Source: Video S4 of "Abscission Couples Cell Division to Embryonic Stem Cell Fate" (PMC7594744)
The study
The authors use cultured mouse ES cells to ask how cell division relates to exit from naive pluripotency. Naive cells are kept in 2i/LIF medium; exit is triggered by moving them to N2B27 medium without the inhibitors and LIF.

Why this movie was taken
To follow microtubules between sister cells after division at different stages of exit. E14 ES cells expressing H2B-RFP (not displayed) are labelled with a low dose of SIR-tubulin, a live microtubule dye, shown in inverted contrast (darker means more tubulin signal). Three panels: left, naive; middle, 25 h after exit was triggered; right, 45 h after. Spinning-disk confocal, Z projections over the whole colony volume, one frame every 15 min; printed clock 0 to 540 min. In the matching figure 0 min is the end of cytokinesis; this is probably also true here. A fully black panel carries no image. Scale bars 10 µm.

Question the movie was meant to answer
What happens over time to the tubulin signal between sister cells after division, and is it the same or different in the three conditions?

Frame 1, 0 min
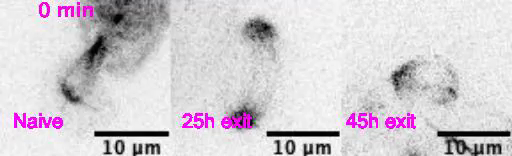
Each dividing ES cell is splitting into two sisters, and its microtubules are passing from spindle to interphase array. During anaphase, antiparallel microtubules bundle between the separating chromosomes. The cleavage furrow then squeezes this central spindle into a thin intercellular bridge with the midbody at its centre. In many cells, severing of bridge microtubules and ESCRT-III-driven membrane cutting (abscission) then separate the sisters, but the bridge can also persist for hours, keeping them connected. The experiment asks how long bridge tubulin lasts in naive cells and in cells 25 h or 45 h into exit from naive pluripotency.

All three divisions look late-mitotic, with tubulin still concentrated at probable spindle poles. At 25 h, two dense foci sit about 12 µm apart with only faint fibres between them; at 45 h, a closer pair is joined by weak curved arrays, so neither yet shows a compact bridge. The naive cell differs: a dense rod lies between a cap-like focus and another focus at the neighbouring tubulin-rich cell mass, probably the central spindle being compacted into a bridge, although the projection could overlay a neighbour's microtubules. Without the H2B signal, exact stage is uncertain, and these differences may reflect slightly different timing rather than cell state.

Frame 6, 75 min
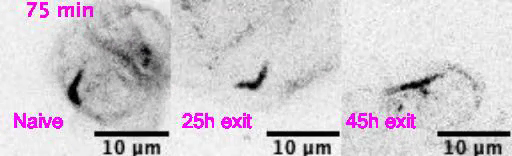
All three sister pairs have now packed their midzone microtubules into a dense intercellular bridge, and none has visibly cut it by 75 min. At 25 h, a compact rod appears by 15 min between the former pole foci, as expected if the furrow gathers the central spindle. The naive and 45 h bundles are clear by 30 min. The 45 h signal nearly vanishes at 15 min, so its timing is uncertain: the spindle may have been disassembling, or the signal was missed.

Around the bridges, finer microtubules outline rounded cell bodies in the naive and 45 h panels, consistent with interphase arrays re-forming. The bridge keeps its strong signal, probably because cross-linked, bundled microtubules resist depolymerization. The naive bundle curves and then kinks, and the 25 h bundle folds into a V, probably as the sisters move or press together. The 45 h bundle stays straighter. So far, bridge persistence does not separate the conditions, although intact tubulin alone cannot prove the cytoplasm is still connected.

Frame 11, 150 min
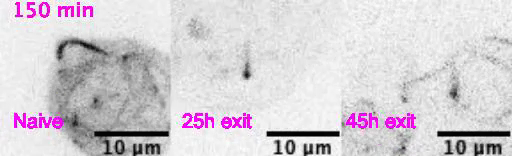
The conditions now begin to diverge: the naive sisters keep a robust microtubule bridge, while both exiting pairs thin theirs, the 45 h pair furthest. The naive bundle bends into a hook with a contour of about 9 µm, the same as at 45 to 60 min, so its short look at 75 min was probably a fold or tilt rather than a shorter bridge. It is slimmer than at 60 min, as expected if its microtubules compact or some are lost, but it has no gap. Separate foci inside the cell body are probably interphase centrosomes.

At 25 h, the V closes: by 105 min one arm looks short, at 120 min a single rod ends in a dense spot, and at 135 min a forked end shows a second arm again. Total tubulin signal stays level through these shapes, which favours a bridge folding at its middle, perhaps at the midbody, over the loss of an arm. Only at 150 min does the signal fall to about half, leaving a spot with a faint tail; this may be the start of microtubule disassembly or severing.

At 45 h, the bundle loses nearly half its signal between 90 and 105 min, is a short zigzag fragment by 135 min and only a weak line at 150 min. The spot beneath it has been separate since 45 min, so it is probably a centrosome. Bridge microtubules are thus coming apart, but this need not mean the sisters are cut free: in HeLa cells the microtubule cut precedes the membrane cut by about 3 h on average (PMC10908825).

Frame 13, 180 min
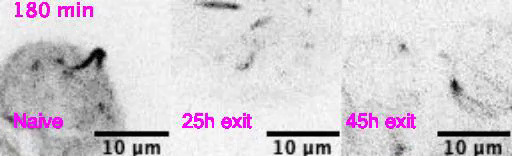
The naive sisters are still holding a dense bridge, the 25 h bridge has become faint, and the 45 h bridge disappears, so the divergence widens. The naive bundle stays dense at about 7 µm, arching from the colony surface at 165 min and folding sharply by 180 min. Both ends still run into the cell mass, so the sisters have probably moved closer and buckled a stiff, cross-linked bundle that has not been severed. The dense apex could be the midbody or simply overlapping arms.

At 25 h, the spot with its tail becomes a small bent bundle about 3 µm long, in the same place and with the same V-like bend as the earlier bridge but only about a quarter of its 135 min signal. The simplest reading is that the bridge has lost most of its microtubules while a thin core remains, although a severed remnant would look similar. A second short rod lies near it. A dense rod also enters from the edge of the view, probably a neighbouring pair's bridge; its strong signal argues that the followed bridge has not dimmed from dye loss alone.

At 45 h, a trace of the weak line remains at 165 min and is gone by 180 min. The persistent focus now has microtubules running from it along the rounded cell outline, strengthening its reading as a centrosome. A small isolated spot could be a midbody remnant or the other sister's centrosome.

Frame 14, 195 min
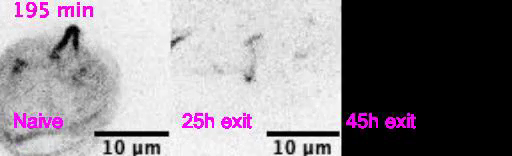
The naive sisters still hold an uncut microtubule bridge more than three hours into the sequence, and it is folding rather than shrinking. The bundle now makes a hairpin with its apex pushed out past the colony surface and both arms running back into the cell mass. Its length along the fold is still about 8 µm, so its ends have probably been brought together by sisters packing closely, buckling a stiff bundle outward. The arms are now clearly separate, so overlap alone no longer explains the dense apex; a midbody at the bend is plausible but unproven. Two foci inside the mass are probably interphase centrosomes, perhaps one per sister.

At 25 h, the faint bundle between the sisters is not clearing further: it again looks like a spot with a tail, slightly stronger than at 180 min, and a barely visible thread runs from it to the short rod about 5 µm away. A thin bridge seen from a new angle would explain both the unchanged site and the changing shape. A centrosome with its microtubules is the main alternative. The neighbouring rod is drifting out of view.

The 45 h sequence has ended, so its blank panel says nothing about those cells.

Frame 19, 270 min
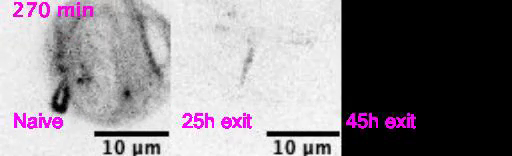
The naive sisters still keep a dense microtubule bridge at 270 min, now folded into a narrow loop at the colony edge. The hairpin opens into a rounded loop by 240 min, then its arms press together. Its contour stays near 7 to 8 µm, so the bundle is probably being bent by sister-cell packing rather than disassembled. The loop swings by more than a quarter turn around the colony between 195 and 270 min while a long bundle opposite it shifts in the same sense, suggesting that the whole colony turns and carries the bridge along.

One arm extends a beaded tail into the cell mass at 225 min; by 270 min, foci lie apart from the loop's base. Partial loss of that arm is possible, but these may be centrosomes, and the loop itself is undiminished.

At 25 h, a single faint bundle stays between the followed sisters in every frame. It is bent at 210 min, a spot with a tail at 225 min, a short bend at 240 min and a 5 to 6 µm rod at 270 min, while its signal hardly changes. A constant amount of tubulin in changing outlines is what one thin bundle tilting and folding would show, so this is probably the bridge, kept with far fewer microtubules. An interphase bundle at the same site cannot be excluded.

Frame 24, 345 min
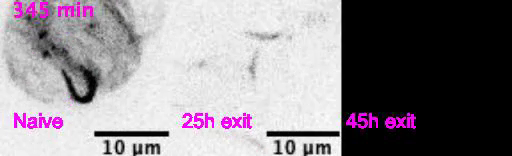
The naive sisters still keep their dense microtubule bridge at 345 min, hours after the 45 h pair lost theirs and the 25 h bridge faded to a thin bundle. The naive bundle has not been dismantled: the narrow loop opens and closes, ending as a wider U with a contour of roughly 10 to 12 µm, up from about 8 µm. Such flexing without fading fits a cross-linked bundle bent by moving cells; the extra length could be real sliding or growth, or a fold now lying flatter in the projection.

From 300 min, a second rounded cell body becomes clear, and the loop emerges at the cleft between the two, as expected for a bridge joining sisters, though their identity is unconfirmed. One arm reaches toward the foci at 285 min and both are long at 300 min, which weakens my suggestion of partial arm loss. The loop and the opposite bundle keep shifting together, consistent with continued colony rotation.

At 25 h, the faint central bundle remains as one coherent rod about 4 to 5 µm long, kinked at 285 and 315 min and straighter at 300 and 330 min. It weakens only slightly, which supports a thin but lasting bridge between these sisters. A second rod, crossing or lying across its end, moves independently and may be a neighbour's bridge or an interphase bundle.

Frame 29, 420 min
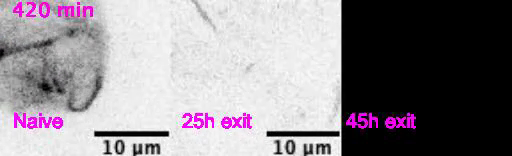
The naive sisters' bridge is now losing microtubules, although it remains a continuous loop seven hours into the sequence. The bundle is still dense at 345 and 360 min and only slightly weaker at 375 and 390 min; then its total signal halves by 405 min and is lower still at 420 min, when it is also visibly slimmer. The rest of the colony, including foci and a long bundle, keeps its signal, so dye bleaching or a general focus change is unlikely. The loop widens, then lies along the rounded cell edge. Stretching could thin it, but the total signal falls without clear lengthening, which favours microtubule depolymerization or loss of cross-linked microtubules. This may precede severing, yet no gap or membrane cut is visible, and a tilt of this bundle alone could contribute.

At 25 h, the thin bridge between the followed sisters is also coming to an end: the rod of about 4 µm at 360 min shortens to about 2 to 3 µm by 375 to 405 min and is a speck of under 2 µm at 420 min. The second rod, 5 to 7 µm long, turns and shifts without breaking up over the same frames, so the dye is still reporting microtubules. That rod is probably a neighbour's bridge or another stable bundle.

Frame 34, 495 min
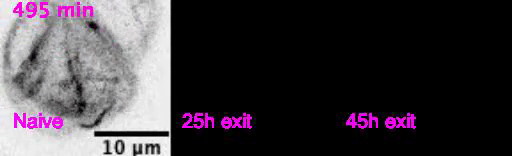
The naive sisters still have a microtubule bundle at 495 min, but the bridge has stayed thin and now shortens. The loop loses its hairpin shape between 420 and 435 min and becomes an open arc along the rounded cell edge. The arc reaches about 9 µm at 465 min, close to the earlier contour, so the bundle probably unfolded as the cells shifted, although loss of the inner arm is possible. Its line is crisp, yet the total signal never recovers from the fall seen at 405 to 420 min: even at its best, at 465 min, it is less than half the 390 min value. The weakening therefore persists through several orientations while the rest of the colony keeps its signal, which supports real loss of bridge microtubules rather than a passing tilt.

From 480 min the arc becomes wavy and shorter, ending as a hook of about 5 µm with roughly a fifth of the 390 min signal. One end may be disassembling or severed, but the colony is still shifting and the bundle could be partly tilted out of the projection. Foci with microtubules spreading through the cell bodies look like interphase arrays.

At 25 h, the last speck of the central bundle is barely detectable at 435 min and gone at 450 min, when imaging ends. The second rod has left the view by 435 min, so its fate is unknown.

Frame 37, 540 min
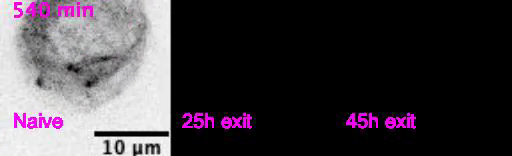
The naive sisters finally lose their visible microtubule bridge, about 8.5 h into the sequence. The hook at the colony edge weakens and shortens from about 5 to 4 µm by 510 min, and no bundle remains there at 525 or 540 min. This completes the decline that began at about 405 min, so gradual disassembly of bridge microtubules followed by final loss or severing is the likeliest course. The colony shifts at the same time, so the last weak bundle could have tilted or moved out of view, and membrane cutting remains unseen.

A compact spot persists at the colony surface at 525 and 540 min, possibly a midbody remnant or a bridge stub seen end-on. Inside, two foci send microtubules along the cell bodies by 540 min, consistent with interphase centrosomes.

With one division per condition, the movie suggests that bridge microtubules disappear sooner as exit proceeds: by 3 h at 45 h, and after about 8.5 h in the naive pair. The 25 h pair lies between, losing most of its signal by 165 min but probably keeping a thin bundle until about 7 h. A review lists microtubule disassembly in mouse ES cells at 8 h or more when naive and about 4 h during exit (PMC9603694).

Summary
After each ES cell divides, spindle microtubules left between the sisters are packed into an intercellular bridge; severing these microtubules normally precedes the final membrane cut of abscission. All three pairs look late-mitotic at 0 min and show a dense bridge by 15 to 30 min. At 45 h, the bundle loses nearly half its signal between 90 and 105 min, is a fragment by 135 min and is gone by 180 min. At 25 h, the bundle folds into a V and closes by 135 min without losing signal, then drops to about a quarter by 165 min. A thin bundle, probably the remaining bridge, stays at the same place until about 360 min, shrinks to a speck by 420 min and is gone at 450 min.

The naive sisters keep a dense bundle that bends into a hook, hairpin and loop, probably buckled as the cells pack and the colony turns. It stays strong to 390 min, loses half or more of its signal by 405 to 420 min without recovering, shortens from about 480 min and is not visible at 525 or 540 min. Meanwhile interphase arrays spread from probable centrosomes.

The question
Bridge tubulin is lost in all three pairs but at different times. It lasts about 8.5 h between the naive sisters and is dense for the first 6.5 h; it is gone by 3 h at 45 h. The 25 h pair is intermediate: most signal is lost by 165 min, and a thin bundle lasts to about 7 h. The 150 and 180 min frames show the divergence, 270 and 345 min the dense naive and thin 25 h bundles, 420 min the decline of both, and 525 to 540 min the naive loss. This fits the order listed in a review, 8 h or more in naive cells and about 4 h during exit (PMC9603694).

The movie answers partly. It follows one division per condition, the late 25 h bundle could be an interphase bundle at the same site, and colony movement could have hidden the end of the naive bridge. The 45 h panel ends before 195 min and the 25 h panel after 450 min. Tubulin loss is not proof of separation: in HeLa cells the membrane cut comes about 3 h after the microtubule cut (PMC10908825), and neither membrane cutting nor cytoplasmic continuity is shown here.

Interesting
1. The naive bridge folds repeatedly while its contour stays near 7 to 12 µm. It may be a stiff, stabilized bundle buckled by cell packing and carried round as the colony turns. I am fairly confident of the folding and turning, less of the cause. Laser cutting, 3D length measurements and perturbing cross-linkers such as PRC1 would test it.

2. The 25 h bridge seems to go in two steps, a sharp drop between 135 and 165 min and then a thin bundle for hours. Most microtubules may disassemble first and a stable core later, or one side may be severed while a remnant persists. Confidence is moderate. Imaging a midbody marker (MKLP1 or CEP55), ESCRT-III and membrane together would show when and where each cut falls.

3. A second long bundle persists in the naive colony, clear at 270 and 420 min. It may be another retained bridge, so that several cells are linked, or just an interphase bundle. Confidence is low. Midbody labelling, lineage tracking and photoactivated GFP diffusing between cells would distinguish these.

